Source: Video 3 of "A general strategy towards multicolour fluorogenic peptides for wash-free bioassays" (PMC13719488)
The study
The authors join the amino acid tryptophan directly to dyes of different colours, build the resulting amino acids into peptides, and test these peptides as imaging probes on live cells. The dyes are designed to be dim in water and brighter in less polar or more viscous surroundings.

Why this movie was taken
It is one of three matching movies, one per dye colour, testing model peptides in bacteria. Live E. coli in a chamber coated with poly-D-lysine received peptide 24 (1 µM), and confocal recording began immediately, with no pre-incubation and no washing, so free peptide stays in the medium. Peptide 24 carries a far-red silicon-rhodamine amino acid at one end of the sequence KKRFSFKKF, chosen for its reported affinity for lipid bilayers. Red is peptide fluorescence (excitation 650 nm); there is no other marker. Single panel, 63× objective. The time between frames is not stated, and no clock or scale bar is visible in the frames seen.

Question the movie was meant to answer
After the peptide is added, where and when does fluorescence appear, and how does it compare with the surrounding medium?

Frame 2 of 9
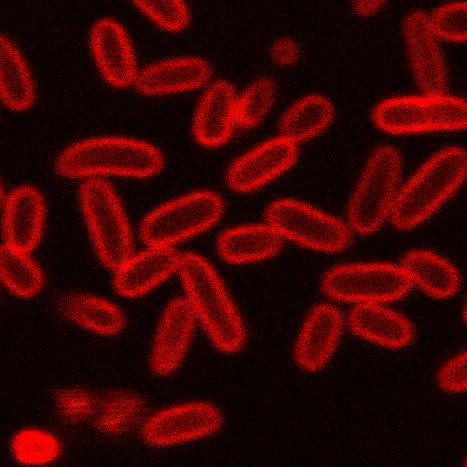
These are live rod-shaped E. coli settled on polylysine, and peptide 24 has already accumulated at their envelopes. A Gram-negative envelope has an outer membrane faced with anionic lipopolysaccharide, a thin cell wall, and an inner membrane rich in anionic phospholipids. The peptide's five lysine and arginine residues should draw it to these negative surfaces, while its phenylalanines and silicon-rhodamine can settle among the lipids. There the dye should brighten, so the movie tests whether binding can be seen without washing away free peptide.

Nearly every in-focus cell carries a continuous outline along its sides and around its poles, about 13 times brighter on the displayed scale than the medium, which is almost black despite containing peptide. That contrast fits local enrichment plus dye turn-on, though the image cannot separate the two. The rim also cannot tell outer from inner membrane. Most cell interiors are dimmer but above background, which could be light from membrane above and below the focal plane or a little peptide inside.

One cell is intensely filled throughout; its envelope is probably breached, letting peptide reach internal membranes and nucleic acids, but no viability marker confirms this. Frame 1 shows no signal from cells or medium, so envelope labelling appeared within this single interval. That blank frame is probably from before peptide arrived, but it could simply carry no image.

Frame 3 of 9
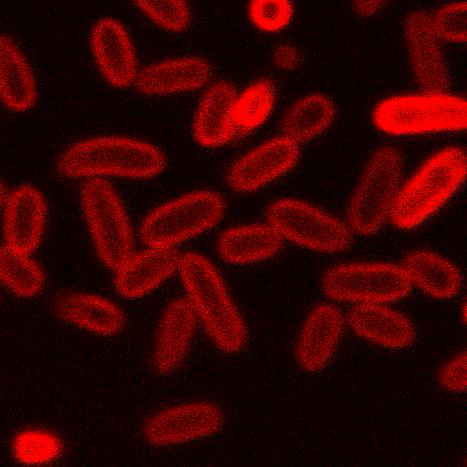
Individual bacteria are now abruptly taking up far more peptide 24, probably because their envelopes are failing as a barrier. Three cells that had only thin outlines, the small one in the upper cluster and two long ones, now have thick, intense rims and brighter interiors, while touching neighbours keep thin outlines. Such cell-by-cell switching suggests a threshold: bound peptide disorders the membrane until more can enter and meet inner membrane, anionic nucleic acids and proteins. Their centres remain dimmer than their edges, so filling looks incomplete. It also supports the earlier reading of the filled cell, though death is still unproven.

One switched cell was constricted at its middle; with the antimicrobial peptide LL-37, septating E. coli are permeabilised earlier (PMC5509375), but one case proves little here. A very bright ring-shaped cell has newly entered view, so its uptake was not seen.

Most other envelopes have dimmed by about a quarter while their centres have not, perhaps through focus settling, bleaching or peptide leaving the surface. The medium, still very dark, has not lost signal, so nothing here shows free peptide being used up by the bright cells.

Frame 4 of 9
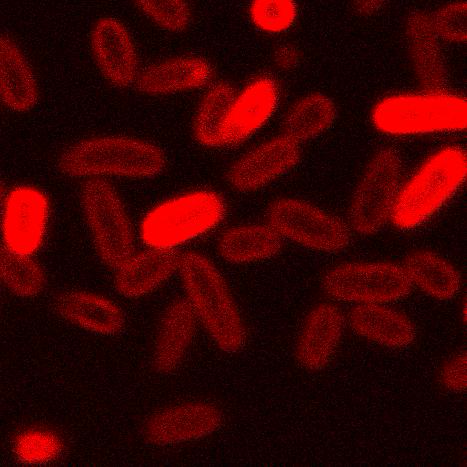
Envelope failure is spreading cell by cell, and peptide is now getting deep inside the cells it has breached. Two more rods, one in the central group and one to its left, went from thin outlines to almost complete filling within one interval, leaving only a slightly dimmer core. The ring-shaped cell and the long rods that switched earlier have also filled inward, as expected if peptide crosses the inner membrane and binds internal anionic material; saturation hides any finer pattern.

Entry can start locally. One rod in the upper group has brightened at a single pole while the rest keeps its weak outline, probably an early breach there. The upper-cluster cell I called small now looks like one half of a longer rod, because the signal has extended along its full length, though the cell may also have tilted flatter into the plane.

Rods touching filled cells remain intact-looking, so contact alone does not trigger failure. Unswitched envelopes have dimmed by about another fifth, with centres almost unchanged. The medium has meanwhile brightened evenly, even far from cells, perhaps as free peptide mixes in, so the dimming does not look like depletion of the medium; bleaching, focus drift or peptide leaving the surface could explain it.

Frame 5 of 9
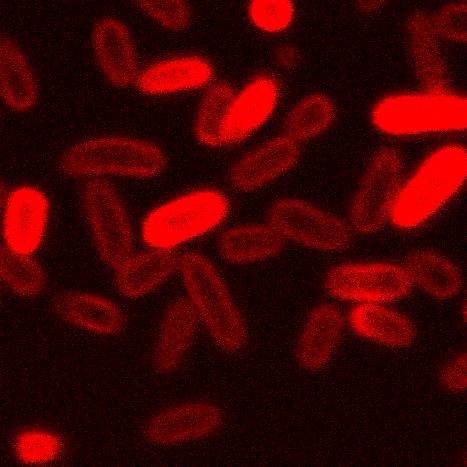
Polar entry has now become whole-cell loading. The upper rod that was bright at one pole now holds intense peptide signal along its full length, with its far end and mottled core slightly weaker. This supports the earlier reading of a local breach: peptide probably entered at that pole and spread along the cell within one interval, or the first defect destabilised the rest of the envelope.

Two closely apposed rods in the lower-right group are at an earlier stage. One has brightened most at the pole facing its neighbour, the other mainly along its sides, and both keep dimmer centres. Their near-simultaneous start could reflect local exchange of peptide or chance; other nearby cells still hold only thin outlines.

Among the cells breached earlier, the diagonal rod at the right has lost its dimmer core, while the central and left ones keep theirs, so cells fill unevenly. The medium has brightened a little more but is still only about a quarter as bright as the weak outlines, which have stopped fading.

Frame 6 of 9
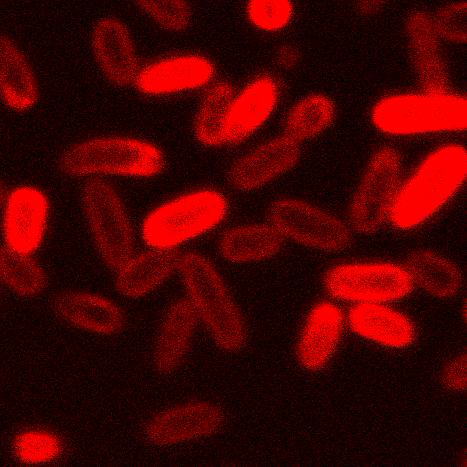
Membrane failure keeps starting at single poles, and more cells are now being breached. The long rod left of the upper group and the rod at the far left edge have each brightened at one pole, while the rest of each cell still has only a weak outline. The right-hand rod of the upper group has also brightened, most at its outer pole. None of these poles touches a filled cell, so local breach does not need a loaded neighbour. Cardiolipin, an anionic lipid of the inner membrane, forms domains at bacterial poles (PMC5587548) and may draw in this cationic peptide, though polar wall or curvature could matter too.

In the lower-right group, the two rods that had begun switching are now heavily loaded, with dimmer centres. A third rod beside them went from thin outline to intense signal within one interval, brightest at the pole facing them. This makes local influence more plausible, yet the rod at the pair's other side keeps its faint outline, so proximity is not sufficient.

The upper rod has lost its mottled core, showing inward filling continues after breach.

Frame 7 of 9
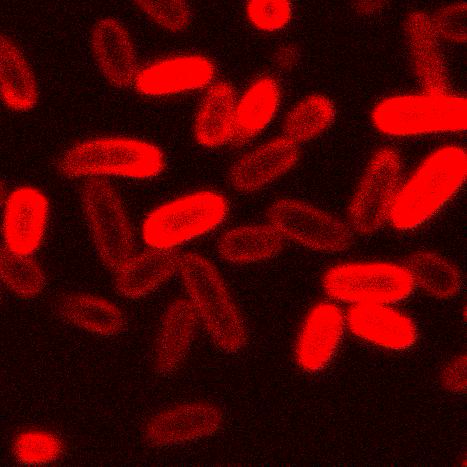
Peptide is now spreading from a breached pole along the envelope faster than it reaches the interior. In the long rod left of the upper group, the polar signal has intensified and advanced along both sides toward the far end; at mid-cell the core rises only in proportion to the rims and stays dimmer. Probably the outer membrane fails first and peptide spreads through the periplasm or along the membranes, with the inner membrane still holding. The far-left rod, still brightest at one pole, has changed much less, so a polar start does not set the pace.

The right-hand rod of the upper group now has a clearer bright patch at its outer pole. The rod touching the filled upper-cluster cell has gained signal mainly at its upper pole; its lower pole was already bright. The rod beside the diagonal cell has brightened toward its upper end. None of these is fully loaded. In the lower-right trio, the two lower rods have nearly lost their dim centres; the upper one keeps its core.

The filled upper-cluster cell's intense region has shortened, leaving its lower end faint. Its contents may have contracted within the envelope, or that end has tilted out of focus. No rod went from thin outline to full loading this time.

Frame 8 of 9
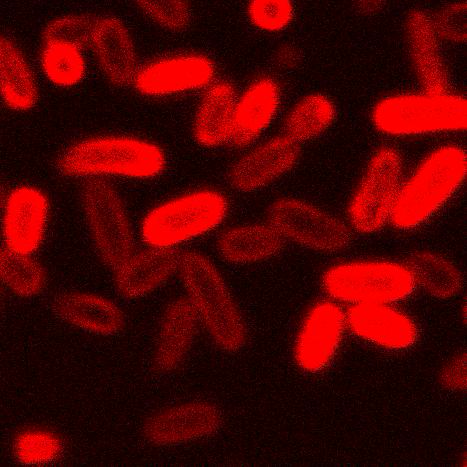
Peptide 24 is now reaching the interior of the long rod left of the upper group: its far end has strengthened and its core brightened, though the first-breached pole still leads. In the far half, where the signal is not saturated, the core has risen from about two-thirds to nearly nine-tenths of the rim. This supports envelope spread followed by slower inward entry, probably as the inner membrane yields, though out-of-focus membrane light could add to the core signal.

Other partial breaches are advancing. The right-hand rod of the upper group has a stronger patch at its outer pole, and the rod touching the filled upper-cluster cell has one at its upper pole. The rod beside the filled diagonal cell has brightened along its rim and most at its lower end; its core has risen too but lags, so peptide may be starting to pass inward. The far-left rod has strengthened along its length, with its first-bright pole still ahead.

Two bacteria have newly entered the plane at upper left: one already loaded and seen end-on, with a small dim core inside a thick ring, the other touching it yet only faintly outlined. Their arrival is not new uptake, but the pairing again shows that contact alone does not breach a neighbour.

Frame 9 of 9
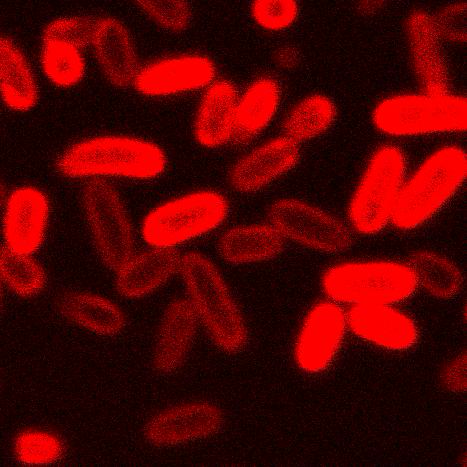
Envelope labelling has again turned into bulk uptake. The rod beside the filled diagonal cell, brighter at its rim than its core before, is now intensely loaded, with a dim core left only near its lower end. This fits peptide gathering at the envelope before the inner membrane fully yields. The long rod left of the upper group is now strongly loaded to its far end, and the far-left rod has brightened along its whole length, so two more polar starts have grown into cell-wide labelling.

In the upper group, the rod with the bright polar patch now carries more peptide along its length, so its polar lead is less distinct. The rod just below has brightened most at the end facing it, perhaps an early breach, and the one beside the filled cell has a stronger rim and interior.

The diagonal cell's dim core is visible again and faint outlines look crisper, suggesting a small focus shift; the core loss I reported there in frame 5 may therefore partly reflect focus.

Many rods still hold only thin outlines in the last frame, so susceptibility varies widely. The medium remains dark, at a little under a quarter of those outlines: peptide 24 is detectable without washing, first at envelopes, then inside individual cells.

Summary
Peptide 24 binds *E. coli* envelopes first, then floods individual cells whose barrier probably fails. Its lysines and arginines should attract it to anionic lipopolysaccharide and phospholipids; its phenylalanines and dye can then insert among lipids, where the dye should brighten. The interval is not stated, so times are frame numbers.

Frame 1 shows no signal. By frame 2 nearly every in-focus rod carries a thin outline, and one is already filled. Three rods brighten abruptly in frame 3, and two more fill almost completely by frame 4, while other outlines lose about two-fifths of their signal and then hold steady. From frame 4, entry often starts at one pole: the upper rod fills along its length by frame 5, while the long rod to its left starts in frame 6, labels along its sides in frame 7 and fills inward by frames 8–9. The lower-right trio loads over frames 5–7. Filled cells presumably hold peptide on internal membranes, nucleic acids and proteins. By frame 9 about fourteen rods are heavily loaded, but a similar number keep only thin outlines.

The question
The movie answers where clearly, when only in frames. Fluorescence appears at the envelopes of nearly all in-focus cells between frames 1 and 2, then at poles and inside a growing subset (frames 3–9). Frame 1 is probably from before peptide arrived, though it could simply carry no image, and no clock converts frames to seconds.

The medium stays far darker than cells, so they are visible without washing. It is not constant: its faint signal nearly doubles from frame 2 to frame 5, evenly across the field, then levels off. On the displayed scale weak outlines are about 13 times the medium in frame 2 and 4–5 times from frame 5. These are not true concentration ratios, because the display scale is unknown and loaded cells saturate. The contrast fits dye turn-on plus local accumulation, which the movie cannot separate. Nor can it tell outer from inner membrane.

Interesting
1. Entry often starts at one pole (upper rod, frame 4; long, far-left and right-hand upper rods, frame 6). The matching movie of peptide 23 also shows single-pole starts, so this is not specific to the far-red dye. Polar cardiolipin (PMC5587548), wall or curvature could favour breach there. The pattern is clear, the cause unknown. Test cardiolipin-deficient mutants and mark old versus new poles.

2. Peptide spreads around the envelope before the core fills (long rod, frames 6–9; less clearly the rod beside the diagonal cell, frames 6–9). The outer membrane may fail before the inner. I am moderately sure, because saturation, focus and out-of-focus light affect core signal. Test with periplasmic and cytoplasmic fluorescent proteins plus a membrane-impermeant DNA dye.

3. Breach is uneven: rods touching loaded cells can keep thin outlines. With the antimicrobial peptide LL-37, loaded cells absorb peptide and spare others (PMC6298785). This movie does not show such depletion: outlines dim only between frames 2 and 4, before most cells load, while the medium brightens. That dimming could be focus, bleaching or peptide leaving the surface, although bleaching alone should not stop at frame 4. Vary cell density and peptide dose, add bleaching controls, and follow regrowth.

